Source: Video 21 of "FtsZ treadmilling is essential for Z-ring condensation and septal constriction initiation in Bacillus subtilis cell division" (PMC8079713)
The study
The authors film division proteins in live Bacillus subtilis, a rod-shaped bacterium, and use drugs and mutants to test what the treadmilling of FtsZ filaments does at each stage of division.

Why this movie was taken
It repeats a drug test with another marker. By file order and text, the cells are strain ME7, in which PBP2B, a septal cell-wall synthesis enzyme, is fused to mNeonGreen and expressed from its native locus (white: PBP2B signal). Cells lie flat in a microfluidic chamber with flowing medium, probably rich medium at 37 °C. The medium is then switched to one with PC190723 (PC19), an inhibitor that acts on FtsZ; the label "+PC19" marks treatment. One panel, one channel. The printed clock runs from -00:32 to 00:57 (hours:minutes), about 1 min per frame; zero is presumably the drug's arrival. Scale bar 5 µm. The frames do not name the strain or marker.

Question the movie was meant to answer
What happens to the PBP2B signal, and to divisions at different stages, after PC19 is added?

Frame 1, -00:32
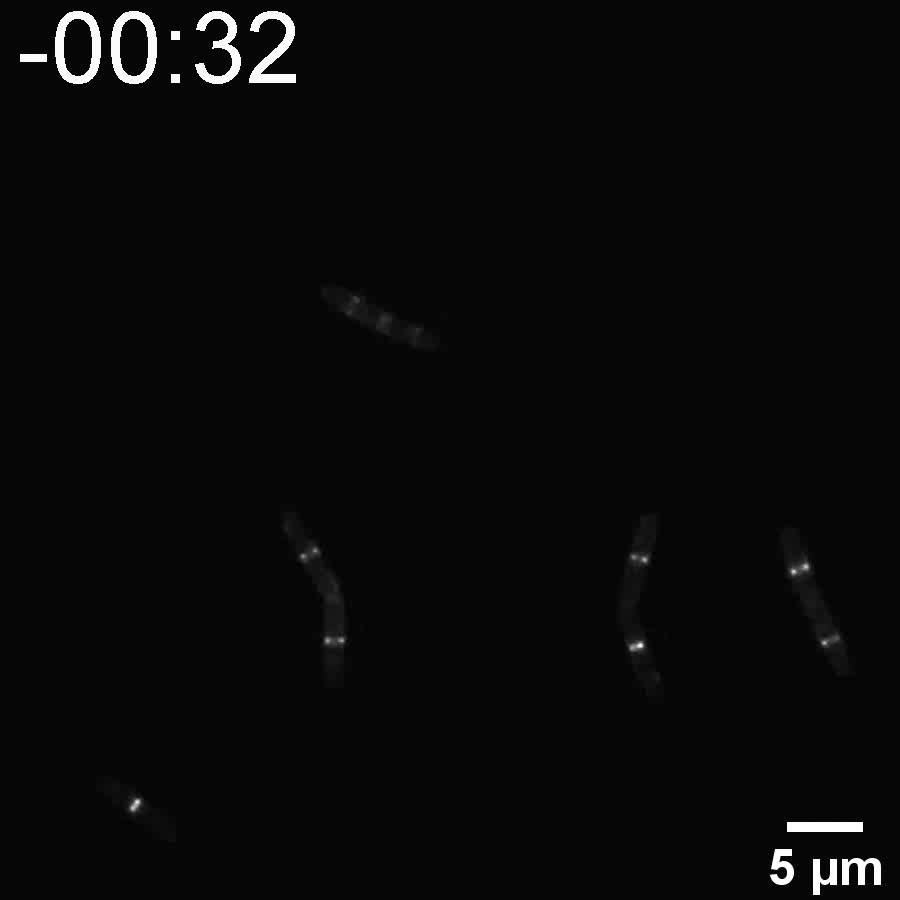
These Bacillus subtilis cells divide by building a cross-wall inward from the cell surface. FtsZ filaments treadmill around the division site, growing at one end and shrinking at the other, and condense into a Z-ring. The ring recruits later proteins, including PBP2B, a transpeptidase that crosslinks new septal peptidoglycan. PBP2B-mNeonGreen therefore reports where the synthesis machinery has gathered, though not directly FtsZ itself or how fast wall is being made. PC19 is known to bind FtsZ and arrest treadmilling within seconds (PMC10994842), so adding it asks which divisions still need that motion: those not yet constricting, or those already under way.

Now, 32 minutes before time zero, the untreated cells span several division stages. The uppermost cell has only faint, broad PBP2B bands at about three places: the outer two are probably sites where the enzyme is just arriving, and the central one may be leftover enzyme at a septum just finished. The three longer rods or short chains each carry two sharp sites, mostly paired spots at opposite sides of the cell, as expected of a ring viewed side-on; the closer pairs have probably begun constricting. The lowermost cell concentrates PBP2B in one compact, bright band, consistent with a septum well into closure. Dim signal along the cell bodies is probably PBP2B in the membrane away from septa, plus some autofluorescence.

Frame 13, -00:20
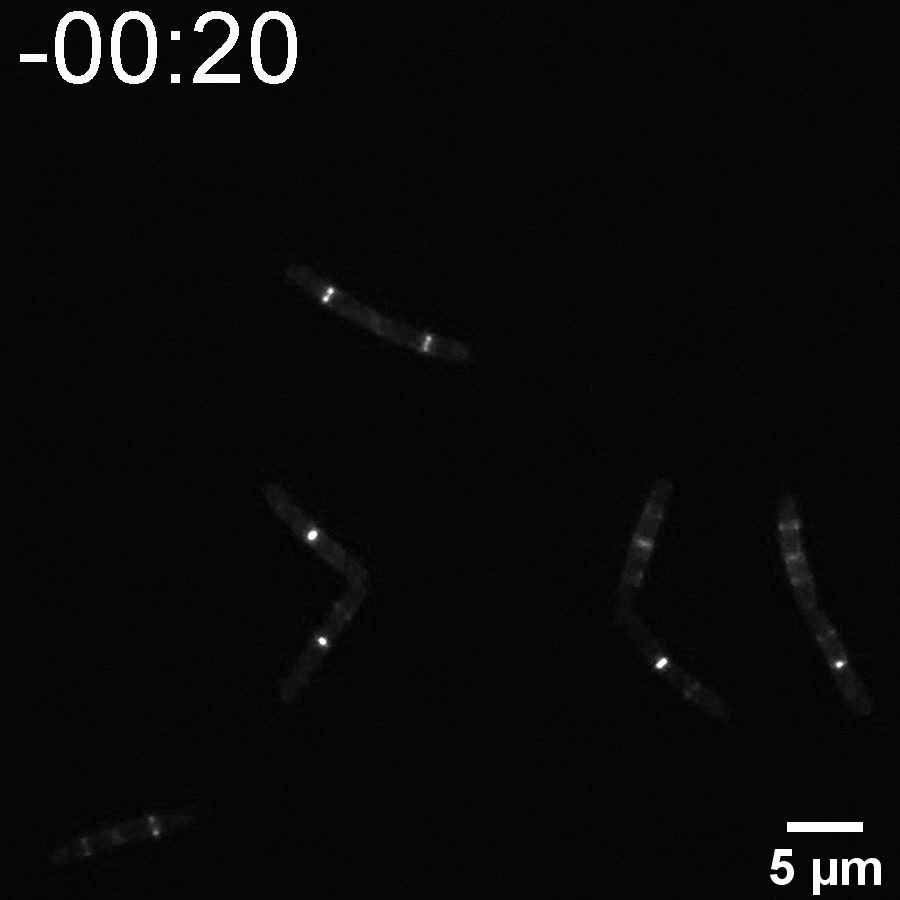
The untreated cells complete the division cycle, giving the baseline for PC19. In the three long chains, the paired PBP2B spots brighten and draw together into single compact signals: the leading edge of the cross-wall closes inward, gathering the synthesis machinery into a smaller ring. Wide pairs collapse to a dot within roughly 10–13 min, while the last step is abrupt. The upper sites of the two right-hand chains go from bright dots to a faint residual band within a couple of minutes, presumably as the machinery disperses once the septum seals.

The enzyme is already moving to the next sites. Weak bands appear beside the closing dots a minute or two before those dots fade, and the lowermost cell, whose septal focus is gone by about -00:23, now has a band in each daughter. The uppermost cell, a little ahead, has sharpened and brightened its two outer bands while its central one faded, which supports reading that central band as leftover enzyme at a finished septum.

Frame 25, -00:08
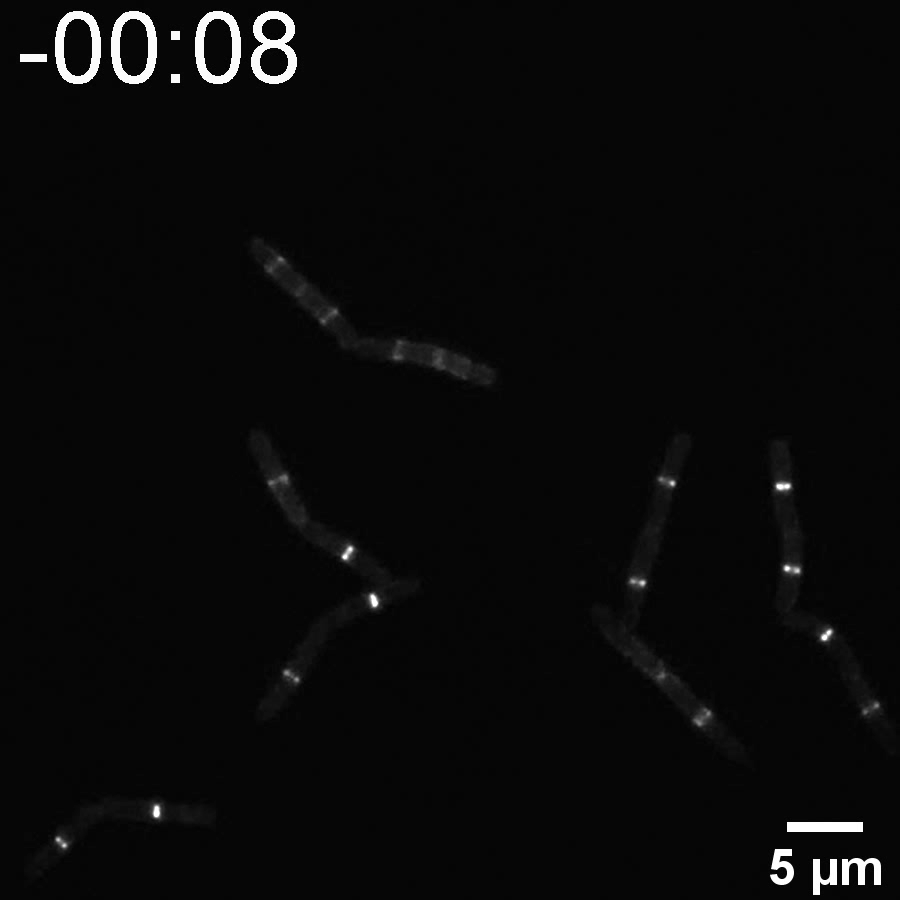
Still without drug, the cells finish one round of septa and move the division machinery into the next. In the uppermost chain, both PBP2B pairs close to bright dots by about -00:14; one is gone by -00:10, the other by -00:08, leaving faint bands on either side. The left chain loses both dots by -00:16, and its inner daughters, next to the central joint, gather sharp PBP2B pairs before their outer sisters do.

Recruitment need not wait for the old septum to let go: in the lower half of the neighbouring chain, a new band builds up beside a dot that stays bright until about -00:10. Some PBP2B is therefore probably drawn from the free membrane pool.

Chains also kink at older junctions, and poles slip past each other in the left chain, probably as wall hydrolases split finished septa. PC19 will thus meet faint bands, paired spots and nearly closed rings side by side.

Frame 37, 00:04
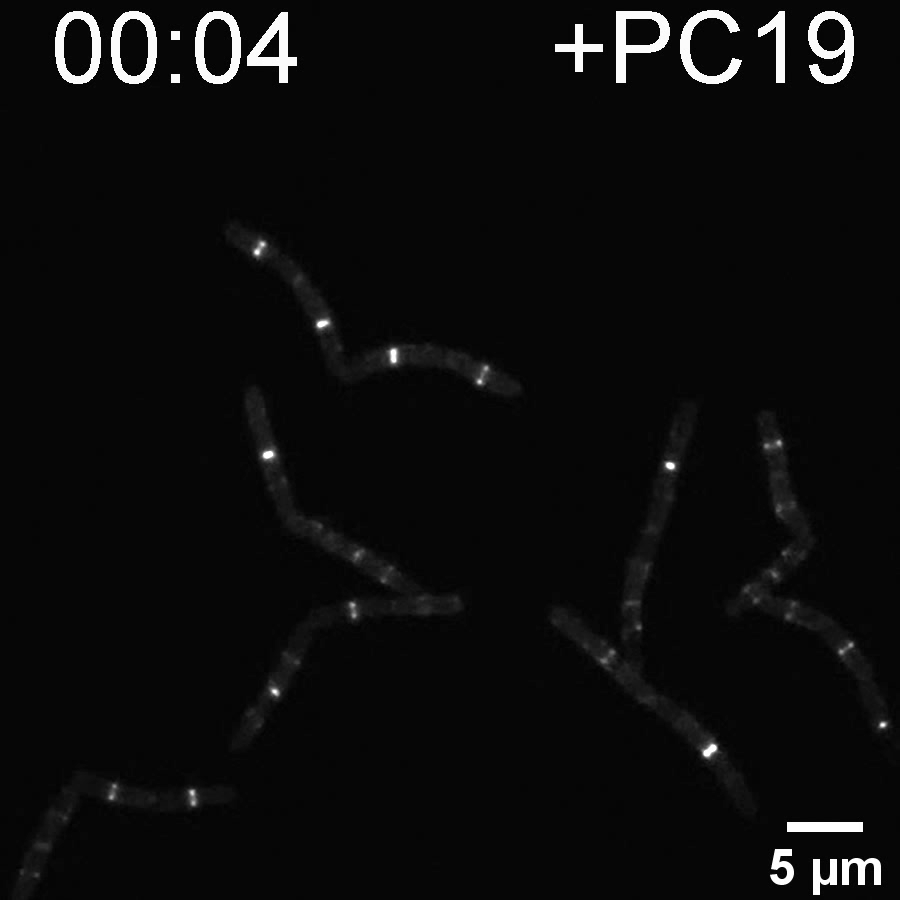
PC19 catches these cells mid-cycle, and in its first four minutes septa already under way keep closing. In the uppermost chain, the two inner PBP2B pairs, which brightened before zero, draw into compact bands by 00:04. The second site of the right-hand chain and the lower site of its neighbour's upper rod, already bright dots at 00:00, lose their signal by 00:04. Late constriction and enzyme release therefore do not stop at once. PC19 arrests treadmilling within seconds in other work (PMC10994842), but when it reached these cells is not shown.

The newest sites are the more telling ones. When the lowermost cell finished a septum just before zero, its daughters had weak pairs by 00:00, and these persist and brighten. In the right-hand chain, three faint, full-width pairs that first appeared within about two minutes of time zero also gain PBP2B. Where septa finish slightly later, enzyme appears mainly as weak spots, with a few loose pairs. PC19-stabilised FtsZ may be failing to condense at these latest sites, but new sites were also faint before the drug, so it is too early to tell.

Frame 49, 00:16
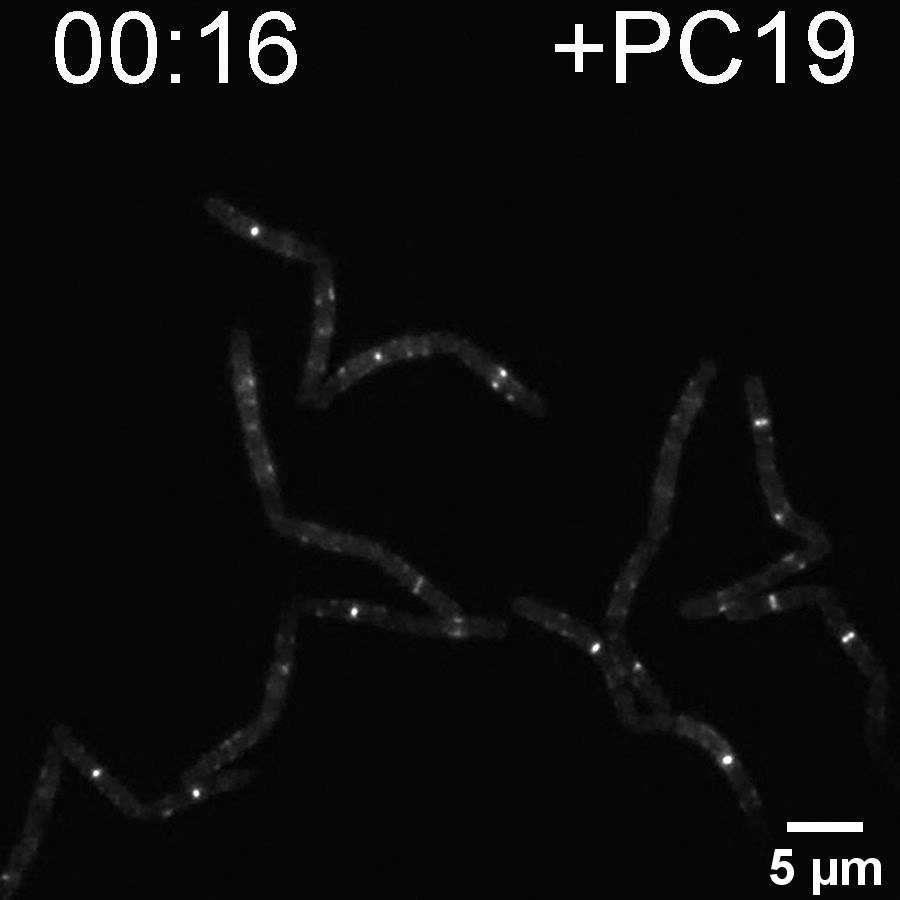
PC19 is now separating the divisions by when their site was assembled. Both PBP2B pairs in the lowermost cell close to dots by about 00:12, roughly the pre-drug pace. The uppermost chain's two inner septa also close, one releasing its enzyme by about 00:15. Sites that held only faint, full-width pairs at time zero advance too: a weak pair in the rod beside the right-hand chain condenses to a bright dot, and three pairs within the right-hand chain brighten and are visibly narrower by 00:16. If PC19 has stopped treadmilling by now, which PBP2B cannot show directly, even barely started sites can begin to constrict without it.

That rule has an exception. The uppermost chain's outer right-hand pair also gains PBP2B, until about 00:11, but stays full width and then breaks into misaligned spots. Recruiting the enzyme was therefore not enough there.

Enzyme released since zero mostly stays as faint spots or loose pairs along the cells, whereas before treatment daughters soon gathered pairs that went on to close. This fits stabilised FtsZ failing to condense into new rings, although one narrow, weak band does form in the left chain's middle rod.

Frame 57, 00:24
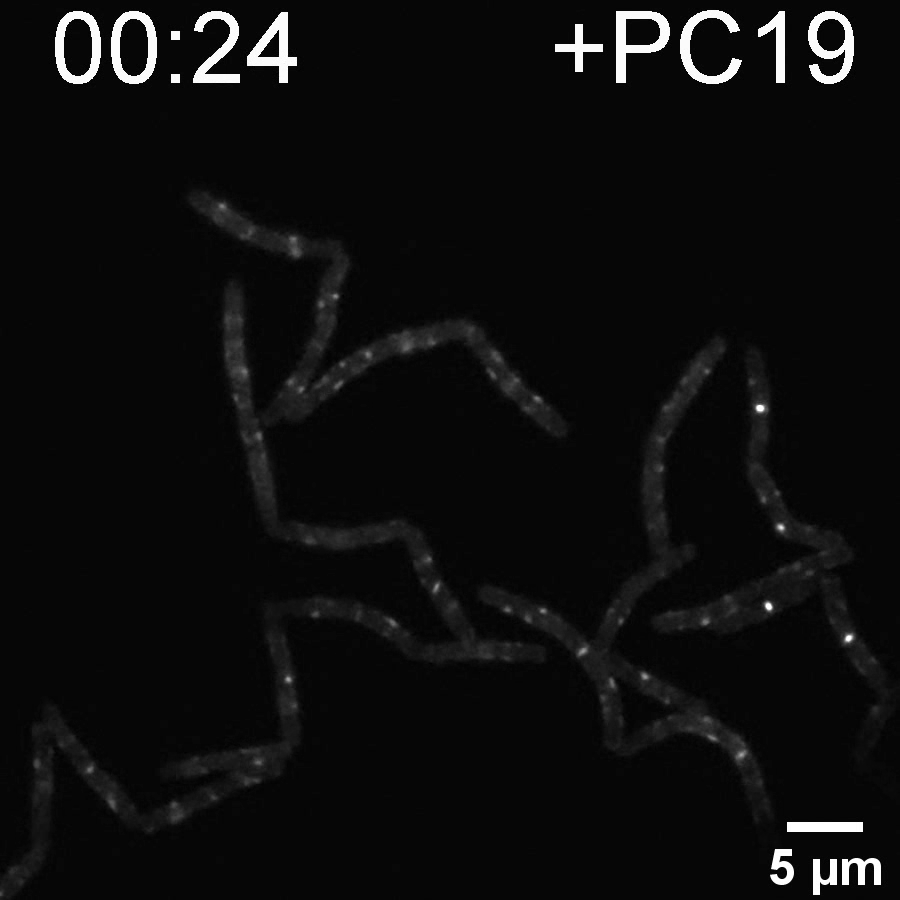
The cells are finishing the septa that had already been started and are not replacing them, so their PBP2B is returning to a dispersed state. Seven compact PBP2B dots lose their signal: five across the uppermost, left-hand and lowermost chains by about 00:21, and two in the central chain by about 00:24, leaving faint traces. As before the drug, each closes to a dot first and then fades within minutes, which fits sealing and release of the enzyme rather than drug-induced dispersal. In the rightmost rods, the three pairs that were faint at time zero narrow to bright dots, so constriction continues 24 minutes into treatment.

The uppermost chain's outer right-hand pair instead dims into scattered spots without narrowing, an apparently abortive division. The left chain's weak band persists but neither brightens nor closes. One new pair does gather, beside the finished septum in the uppermost chain's left rod, from about 00:20, but it stays dim and full width, consistent with stabilised FtsZ recruiting PBP2B yet failing to condense. The cells nevertheless lengthen, and several junctions sharpen into kinks, so wall growth and separation at finished septa probably continue.

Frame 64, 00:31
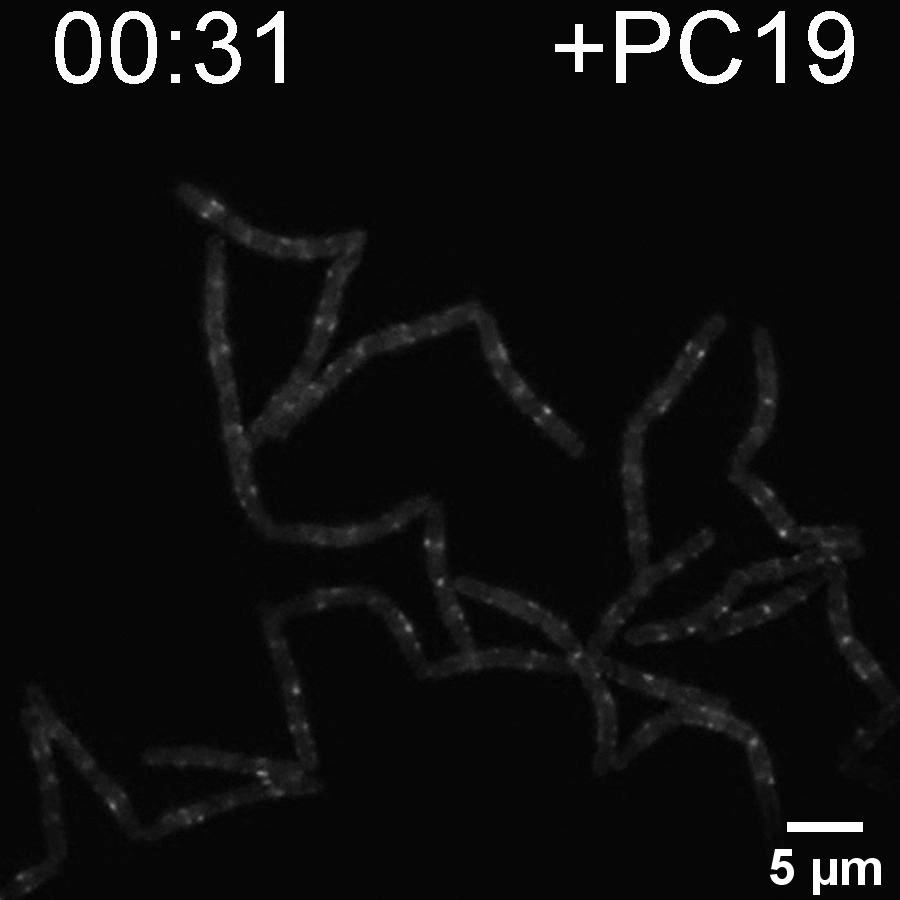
The last septa that were under way have now finished. Three of the bright PBP2B dots still present in the rightmost rods at 00:24 hold for a few minutes, then drop away between about 00:26 and 00:30. That abrupt end matches the pre-drug sealing pattern, so the late steps of constriction were probably intact under PC19. These sites first appeared at about time zero, so they took nearly 30 minutes, longer than the 16–22 minutes of septa completed before the drug. This fits other work in which arresting treadmilling slows PBP2B movement without stopping it (PMC10994842).

A fourth spot, near a bend in the right-hand chain, stays compact and fairly bright at 00:31. It had settled at one side of the cell rather than narrowing from a pair, so it is probably a cluster, not a sealing septum.

Released enzyme still builds no closing ring. The pair in the uppermost chain's left rod breaks up by about 00:31 without narrowing, and loose pairs elsewhere neither brighten nor close. The left chain's weak band shrinks to a small dim spot without ever becoming bright, so it probably stalled. The rods keep lengthening, so elongation does not depend on the blocked step.

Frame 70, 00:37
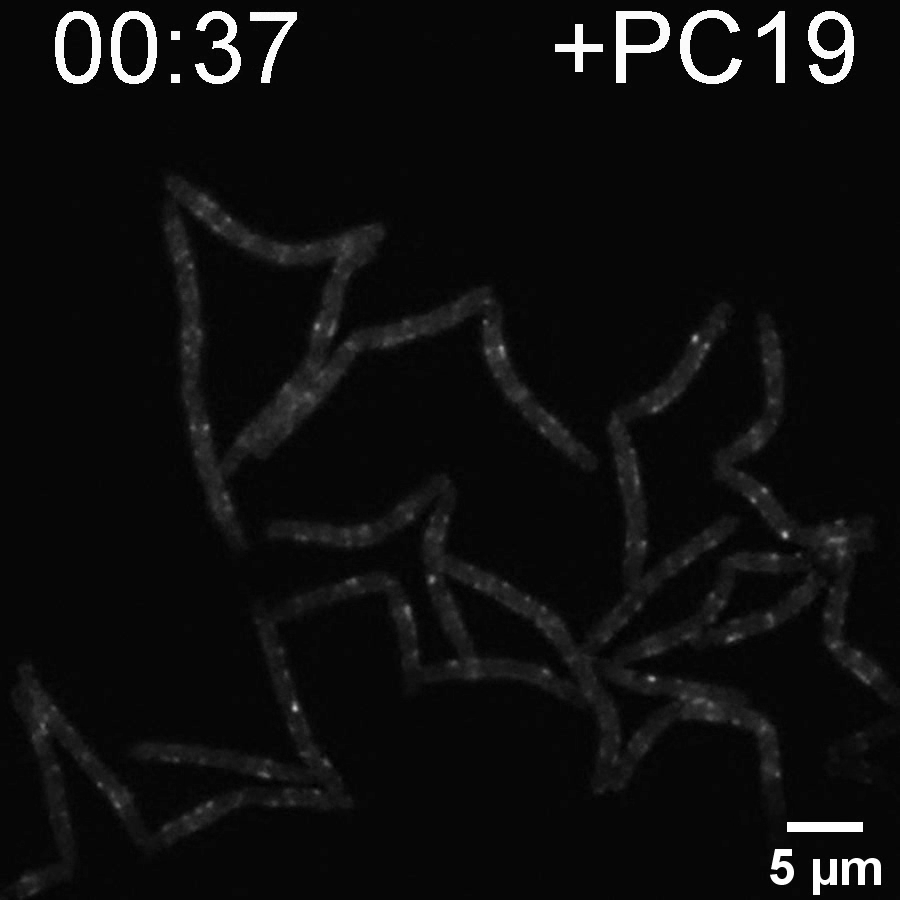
With no productive ring left to serve, PBP2B keeps forming small clusters that come and go, while growth and cell separation continue. The loose pair near the tip of the uppermost chain's right-hand rod fades over about 00:33–00:35 without narrowing, and spots nearer that rod's joint are the stronger ones by 00:37. This turnover shows that the enzyme can still gather locally, probably on stabilised FtsZ, but does not build a lasting ring.

Two longer-lived spots gain enzyme. The left chain's stalled site, in its middle rod, dims until about 00:34 and then brightens again, so its enzyme has not been released. A separate spot, in the upright rod of that chain's lower arm, stays compact and becomes clearly brighter. Neither shows a pair closing or an abrupt loss.

The long upper arm of the left chain breaks from the next rod at about 00:35, and the poles move about 2 µm apart. Wall hydrolases are probably splitting a septum finished earlier, with growth forces pulling the sisters apart. PC19 has thus not visibly blocked separation or lengthening.

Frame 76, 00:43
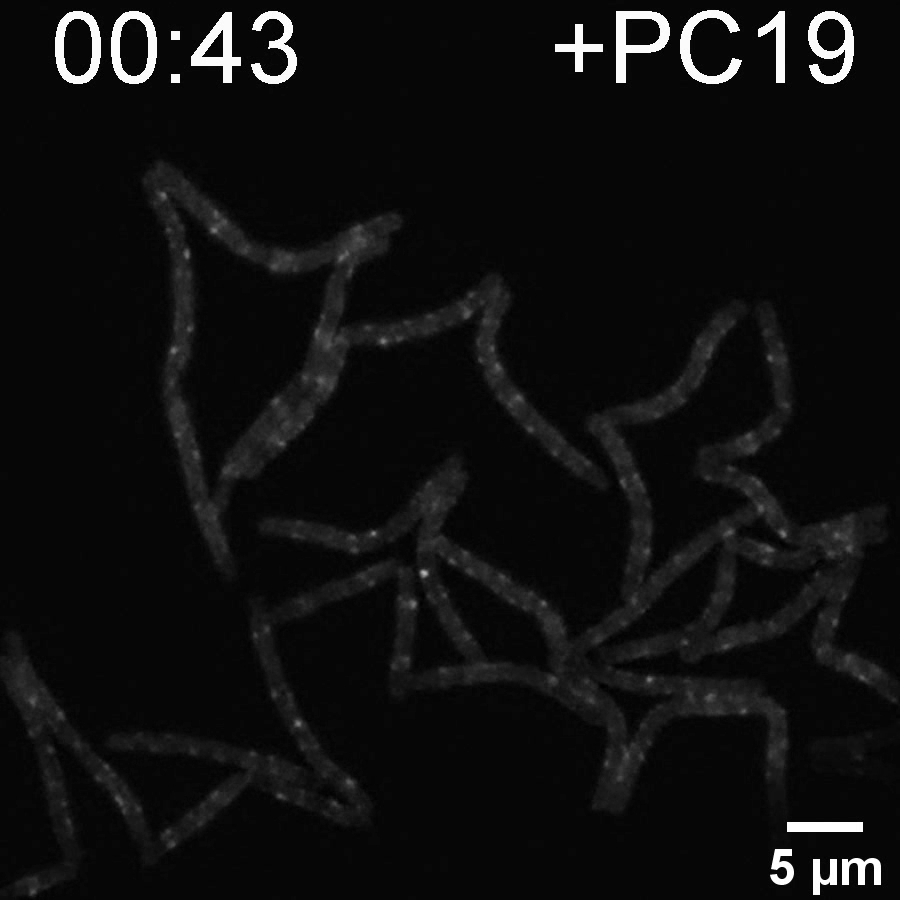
PBP2B still gathers into clusters rather than a ring, and two of them outlast the rest. The left chain's stalled site, now a compact spot in its middle rod, brightens about 1.5-fold to 00:43. It is either a late escaper or a long-lived cluster. The spot in the upright rod of that chain's lower arm dims from about 00:38 but is still distinct at 00:43, so it has neither sealed nor dispersed.

Other clusters turn over. Scattered enzyme in the lower arm's short inner rod collects into a spot at one side of the cell by 00:38, then weakens a little. The pair near the joint of the uppermost chain's right-hand rod loosens into shifting spots from about 00:40, a bright spot near the upper tip of the central chain fades, and the compact spot near the bend of the right-hand chain brightens to about 00:39 and then roughly halves. These gains and losses are gradual, unlike the abrupt drop at sealing septa.

Rods still lengthen, and rounded bends in the central chain open into sharp corners, so older septa probably keep splitting.

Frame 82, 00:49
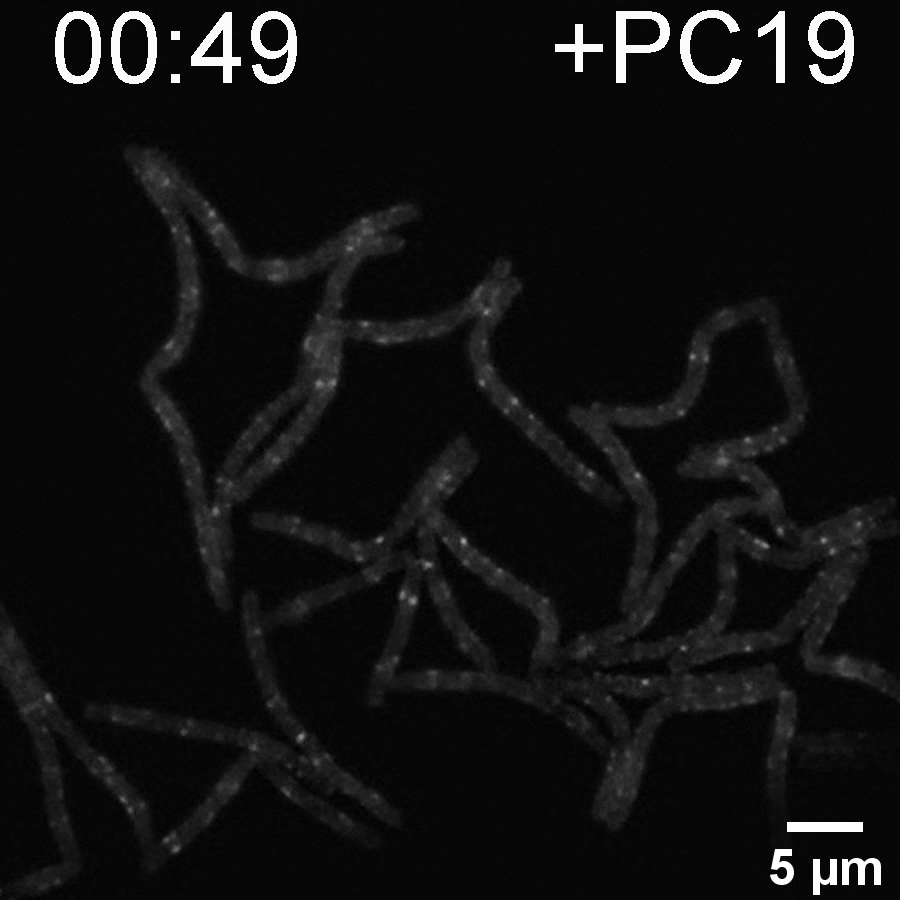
About 49 minutes into treatment, these cells remain stuck at ring assembly: PBP2B still clusters locally, but no cluster matures into a closing septum. The compact spot in the left chain's middle rod dims unevenly after 00:43 and persists to 00:49 as a weaker spot, without the abrupt loss seen at sealing septa. It therefore looks more like a longer-lived cluster than a late escaper. In the short inner rod of the same chain's lower arm, a second spot appears opposite the first at about 00:48, so PBP2B now forms a pair across the cell, as wide as an unconstricted ring. Stabilised FtsZ can thus still support a ring-like arrangement, though whether it can close is open. A short rod in the right-hand chain keeps a small streak of signal that does not narrow, and the upright rod's spot persists.

Old junctions, meanwhile, keep coming apart. The left chain's long upper arm folds into a sharp corner, and the hairpin at the lower end of the upright rod opens into two side-by-side poles. Hydrolases are probably still splitting septa completed earlier, while growth pushes the sisters past each other, so the arrest remains specific to making new septa.

